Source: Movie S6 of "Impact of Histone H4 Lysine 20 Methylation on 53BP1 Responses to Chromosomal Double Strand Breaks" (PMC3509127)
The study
The authors use a focused multi-photon laser (780 nm) to damage DNA in a tiny volume of the nucleus of living mouse embryonic fibroblasts, film the repair protein 53BP1, and test whether methylation of histone H4 at lysine 20 (H4K20) matters for its behaviour.

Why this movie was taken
It shows one cell lacking the H4K20 dimethylases Suv4-20h1 and Suv4-20h2 and also overexpressing PR-Set7 from a retrovirus, done to interfere with the cell's own H4K20 monomethylase. The grey signal is mCherry-F53BP1, a fluorescent 53BP1 fragment containing its chromatin-localization domains, seen by epifluorescence. Single panel. The printed clock runs from -01:00 to 30:00 min:sec, 63 frames, which fits 30 s per frame; two images were taken before the 5 s laser exposure, so zero is presumably the laser. The white box is not explained, but probably marks the targeted site. Scale bar 10 µm.

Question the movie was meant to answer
Does the mCherry-F53BP1 signal change at the laser-targeted site in this cell, and if so, when and by how much?

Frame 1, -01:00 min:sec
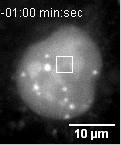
The nucleus of a living mouse fibroblast holds a mobile pool of mCherry-F53BP1, ready to bind chromatin around DNA double-strand breaks. In other work, breaks activate ATM, which phosphorylates H2AX; MDC1, RNF8 and RNF168 then build ubiquitin marks on the flanking chromatin. 53BP1 is retained there partly through its tandem Tudor domains, which bind H4K20me2 and, to a lesser extent, H4K20me1. This cell lacks Suv4-20h1/h2, the enzymes that turn monomethyl into dimethyl, and its PR-Set7 step has been perturbed too, so the laser will test whether the fragment can still gather at breaks when that histone contact is probably weakened. The methylation state itself is not visible here.

Before the laser, most of the fragment is spread through the nucleoplasm, with broad, slightly richer patches, but about ten compact foci already stand out, one much larger than the rest. These probably mark spontaneous or replication-associated damage, which disturbed H4K20 methylation could promote; aggregates of the overexpressed fragment are an alternative. If they are repair foci, some local retention is still possible in this cell. The probable target contains no distinct focus, only the diffuse pool, giving a clean baseline for recruitment.

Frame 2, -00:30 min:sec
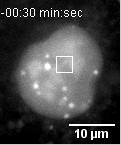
The fragment's distribution is essentially steady before the laser: the same foci persist for 30 s, and the target still holds only the diffuse pool, with no focus forming there. Persistence means that each focus is a stable structure, but it does not show that individual molecules stay put. In other work, 53BP1 exchanges at repair foci while the focus itself endures. Nor does it separate spontaneous damage from aggregates.

The foci keep their arrangement and mostly shift together by a few tenths of a micrometre, as expected if the nucleus moves or turns slightly and carries its chromatin along. Slight dimming of some foci, such as the one near the nuclear edge beside the brighter patch, is probably a change in focal depth rather than fragment release. A later, sustained local rise at the target would therefore stand out from this baseline.

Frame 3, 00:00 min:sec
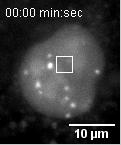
The nucleus has probably just taken the laser hit, but F53BP1 has not gathered at the target. That is no verdict on H4K20 methylation: in other work, 53BP1 foci begin to form only about 1–3 minutes after irradiation (PMC3408406), because H2AX phosphorylation and RNF8/RNF168 ubiquitination must come first.

The striking change is nucleus-wide: the diffuse pool dims by about a quarter. Many molecules probably diffused through the focal volume during the 5 s exposure, were bleached and mixed with the rest. The target is hit hardest: it matched its surroundings before and is now about 12% darker, a shallow hole in the mobile pool that mixing has not yet filled. The pre-existing foci keep their brightness above the nucleoplasm, as expected if bound molecules away from the beam were spared, which argues against a focus or illumination change. The paper's wild-type cells show the same general dimming and dark target at this moment. Later recruitment must be judged against this lower nucleoplasmic level.

The foci also shift together by about 0.3–0.6 µm, so the damaged chromatin probably moves with them.

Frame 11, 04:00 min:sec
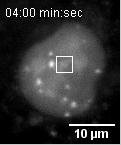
F53BP1 may just be starting to gather at the damaged chromatin. The shallow bleached hole refills by about 02:00 as mobile molecules mix back in, then a faint, grainy rise appears by 03:30–04:00, peaking about 25% above the surrounding nucleoplasm. That is no stronger than natural patches elsewhere and far weaker than the existing foci, so it must persist and grow to count as recruitment. A lag is expected while the γH2AX and ubiquitin marks are built, but the paper's two wild-type cells and its cell lacking only Suv4-20h1/h2 show clear recruitment by 02:00–02:30 and are at least 2.6 times the background by 04:00. This cell is late by comparison, although single cells cannot assign the delay to H4K20 methylation.

The diffuse pool stays near its dimmed level and fades only slowly, which favours lasting bleaching. The old foci survive, though several fade modestly, probably through bleaching or focal drift; competition from new breaks is possible but unsupported so far.

The nucleus appears to turn slightly, shifting most foci by a few tenths of a micrometre. Two lower foci also separate by roughly 0.6 µm, so local chromatin movement or nuclear deformation probably contributes.

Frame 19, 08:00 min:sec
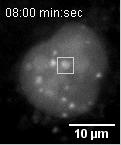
F53BP1 is now clearly gathering on the damaged chromatin, so the faint rise at 04:00 was probably real recruitment. The peak climbs steadily, from about 1.25 times the surrounding nucleoplasm at 04:00 to 1.45 at 06:00 and 1.65 at 08:00, in an uneven patch about 1.6 µm across. It rivals many old foci but is still dimmer at its peak than the large neighbour. The lag and gradual build-up fit retention on break-induced chromatin marks forming around many breaks.

Loss of Suv4-20h1/h2 and the PR-Set7 perturbation therefore do not abolish recruitment here. It is slower than in the paper's two wild-type cells and its cell lacking only Suv4-20h1/h2, which pass this level within about 2–2.5 minutes; other work also found only minor 53BP1 defects in Suv4-20h-deficient fibroblasts (PMC8897848). The added PR-Set7 perturbation may weaken retention, but cell-to-cell variation or a different laser dose could do the same. Residual H4K20 methylation, or binding to RNF168-dependent H2A ubiquitin as known from other work, could support what remains.

Several old foci fade. Competition for a limited pool is now more plausible, but bleaching and focal drift remain. The nucleus turns clockwise by about 6°; the target, near the turning centre, moves little.

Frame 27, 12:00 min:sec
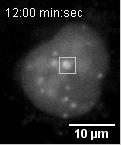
F53BP1 keeps building up on the damaged chromatin. The grainy patch becomes a smoother, brighter domain, matches its large neighbour by about 09:30–10:00, and by 12:00 is the strongest accumulation in the nucleus. Its peak rises from about 1.65 to 1.9 times the surrounding nucleoplasm, and the gain continues after 10:00, so loading still exceeds release. The domain spans about 1.7–1.8 µm, only slightly wider than at 08:00, so most of the gain comes from filling binding sites within the damaged region, with little outward spreading. The paper's two wild-type cells and its cell lacking only Suv4-20h1/h2 pass this level by about 02:00–03:00, so this accumulation is comparatively slow.

The neighbouring focus fades strongly while staying about 2.6 µm from the target, so the new domain did not form by their merging. The large focus in the left half of the nucleus also fades and blurs, while several foci in the lower nucleus hold up better. This unevenness argues against uniform bleaching alone; focal drift, dissolving foci or competition for F53BP1 remain possible. The nucleus now mainly drifts by 0.3–0.4 µm, with little further turning.

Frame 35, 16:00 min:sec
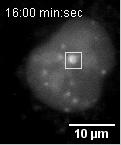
F53BP1 is still accumulating on the damaged chromatin, in a domain about 1.8 µm across. The domain itself brightens by nearly 10% while the surrounding nucleoplasm dims by about 6%, so its peak rises from about 1.9 to 2.2 times the surroundings. Because bleaching works against that gain, loading must still exceed release. This supports slow but sustained retention in this cell despite the H4K20 perturbation.

Most older foci continue to weaken, including the neighbour beside the target, while the focus at the right nuclear edge holds up better. Competition for a bleached, limited pool would fit, but focal drift or dissolving foci could also contribute. One lower focus turns grainy only at 16:00, too briefly to call it breaking up.

The nucleus drifts and resumes turning clockwise, by about 5°. The domain travels about 1.7 µm with its neighbour, keeping their spacing, as expected for F53BP1 held on chromatin.

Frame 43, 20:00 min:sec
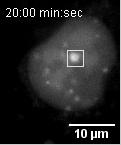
F53BP1 continues to load slowly onto the damaged chromatin. The domain brightens by about 5% and becomes a little rounder and wider, about 1.9 µm across, while the nucleoplasm dims by about 6%; its peak rises from about 2.2 to 2.45 times the surroundings. The gain is slower than earlier but exceeds frame-to-frame variation, so binding and release have not yet balanced. There is no sign of net release by 20 minutes, so the breaks probably still carry their retention marks; the movie cannot show whether they are being repaired.

The neighbour beside the target has almost merged into the nucleoplasm, whereas the right-edge focus changes little. Competition for F53BP1, bleaching and focal drift remain possible. The lower focus that looked grainy at 16:00 is compact again by 18:30–20:00, so it did not break up.

The domain and most foci move together by about 0.6 µm, mainly before 18:30 and with little turning, so the whole nucleus drifted.

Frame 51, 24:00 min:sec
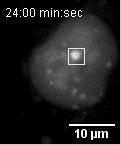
F53BP1 accumulation on the damaged chromatin is slowing but not finished. The domain brightens by only about 3%, yet the nucleoplasm dims further, so its peak reaches about 2.7 times the surroundings in a rounded domain about 2 µm across. Its brief unevenness around 22:00 does not last. With bleaching continuing, this means binding still slightly exceeds release, probably with constant exchange of molecules, and nothing disperses through 24 minutes in this perturbed cell.

The nucleus now turns counterclockwise by about 6–7°, gradually reversing its earlier clockwise rotation. Foci at the right and lower edges travel about 1.5 µm, while the domain, near the turning centre, moves only about 0.5 µm. Spacing between the domain and the foci changes by less than about 0.5 µm, so the chromatin moves almost as one body. Cytoskeletal forces on the nuclear envelope probably drive the turning, but this movie cannot show them.

Several old foci remain weak. The small left focus fades around 21:30–22:30, then sharpens by 24:00, which suggests that focal depth contributes to such dimming, rather than F53BP1 loss alone.

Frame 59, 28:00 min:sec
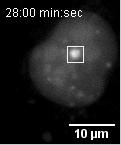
F53BP1 stays held on the damaged chromatin and accumulation is now levelling off: the domain remains about 2 µm across and its own brightness no longer clearly rises. Its peak reaches about 2.9 times the surroundings, partly because the nucleoplasm keeps dimming. Binding and release are therefore approaching balance, although bleaching could hide a little further loading. With no dispersal by 28 minutes, the retention marks probably persist, and most molecules may still be exchanging. This says nothing about repair progress.

The nucleus reverses its turning again, now clockwise by about 3–4°, while the domain drifts about 0.4 µm. Foci at the lower and left sides travel about 0.7–1.0 µm, so the chromatin is carried largely as one body. This back-and-forth looks more like fluctuating cytoskeletal forces than sustained rotation.

The small left focus dims, sharpens at 26:00 and dims again, which fits shifting focal depth. The lower-right focus blurs from 27:30, too recently to tell F53BP1 release from defocus.

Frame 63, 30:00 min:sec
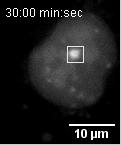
F53BP1 is still held on the damaged chromatin at 30 minutes: the domain stays about 2 µm across, at about 2.9 times the surrounding nucleoplasm, with no further change in brightness. Recruitment in this cell therefore ran from a first hint near 04:00, through half of the final accumulation by about 09:00 and three quarters by about 15:30, to a level that is nearly flat only over the last several minutes. The H4K20 perturbation did not prevent accumulation or lasting retention. Compared with the paper's two wild-type cells and its cell lacking only Suv4-20h1/h2, which exceed 2.5 times background within about 4 minutes, this cell took about 20 minutes, so recruitment was markedly slower; one cell cannot show that H4K20 methylation is the reason. Repair itself remains unseen.

The nucleus moves little. Several lower foci shift about 0.2–0.4 µm downward while the domain barely moves, which may reflect slight deformation or tilt, but these weak foci are hard to place that precisely.

The lower-right focus that blurred at 27:30 is clearer at 28:30 and weaker again afterwards, which hints at shifting focal depth, although its overall decline could also include F53BP1 release.

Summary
53BP1 normally circulates in the nucleus and gathers where break signalling has marked the flanking chromatin; in other work these marks include γH2AX, RNF168-dependent ubiquitin and methylated H4K20. In this perturbed cell, F53BP1 began mostly diffuse, with about ten compact foci away from the target. At 00:00 the diffuse pool dimmed by about a quarter and the target became a shallow dark hole, probably because mobile molecules were bleached during the laser exposure; the hole refilled by about 02:00. A faint rise appeared by 03:30–04:00 and grew slowly and continuously: half of the final accumulation was in place by about 09:00, three quarters by about 15:30, and it levelled off only after about 24:00–27:00. By 12:00 the damaged chromatin held the strongest accumulation in the nucleus, and nothing dispersed through 30:00. Meanwhile most older foci faded, and the nucleus drifted and turned back and forth, carrying the domain with its chromatin. Repair itself was not visible.

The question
Yes, F53BP1 accumulates at the targeted site, but slowly. The frames at -01:00 and 00:00 show no accumulation there; 04:00 shows a possible onset, 08:00 clear recruitment (peak about 1.65 times the nearby nucleoplasm), 12:00 about 1.9 times, 20:00 about 2.5 times and 30:00 about 2.9 times. The later ratios are helped by bleaching of the background, but the domain's own brightness also rises until about 24:00. In the paper's movies, two wild-type cells and a cell lacking only Suv4-20h1/h2 are clearly responding by 02:00–02:30 and exceed 2.5 times background within about 4 minutes, where the display clips them; knocking down RNF8 gives a slow rise to only about 1.6 times. A second cell lacking Suv4-20h1/h2 and expressing PR-Set7 is presented as a non-responder. This cell is therefore a slow responder: the H4K20 perturbation did not abolish recruitment here, and may have slowed it. Single cells, uncalibrated display and unknown methylation levels prevent a firm attribution or an absolute amount.

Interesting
Old foci fade while the new domain grows; the large neighbour is nearly lost by 20:00 and most others fall to between a fifth and a half of their early brightness, more than the nucleoplasm, which falls to about 60%. In the non-responding cell, the focus at the nuclear edge keeps about 80%. Damaged chromatin may compete for a limited F53BP1 pool. Confidence is low, because focal drift also fits, bleaching contributes, and the foci may differ between cells. Z-stacks of unirradiated cells imaged identically, and cells expressing different amounts of F53BP1, would test this.

The domain mostly fills in, widening only from about 1.6 µm at 08:00 to 2.0 µm by 24:00. Retention marks may spread a little and then stay confined to chromatin near the breaks. I am fairly sure of the modest widening, less sure of the cause, since blur and nuclear tilt could contribute. Confocal imaging with γH2AX and ubiquitin staining at fixed times would test it.

The nucleus turns clockwise by about 12° in all, then counterclockwise by about 6–7° between 20:00 and 24:00, then clockwise again. The motion is clear; fluctuating cytoskeletal forces are a guess, and a link to damage is unknown. Unirradiated controls, with dynein or LINC-complex disruption, would separate these possibilities.

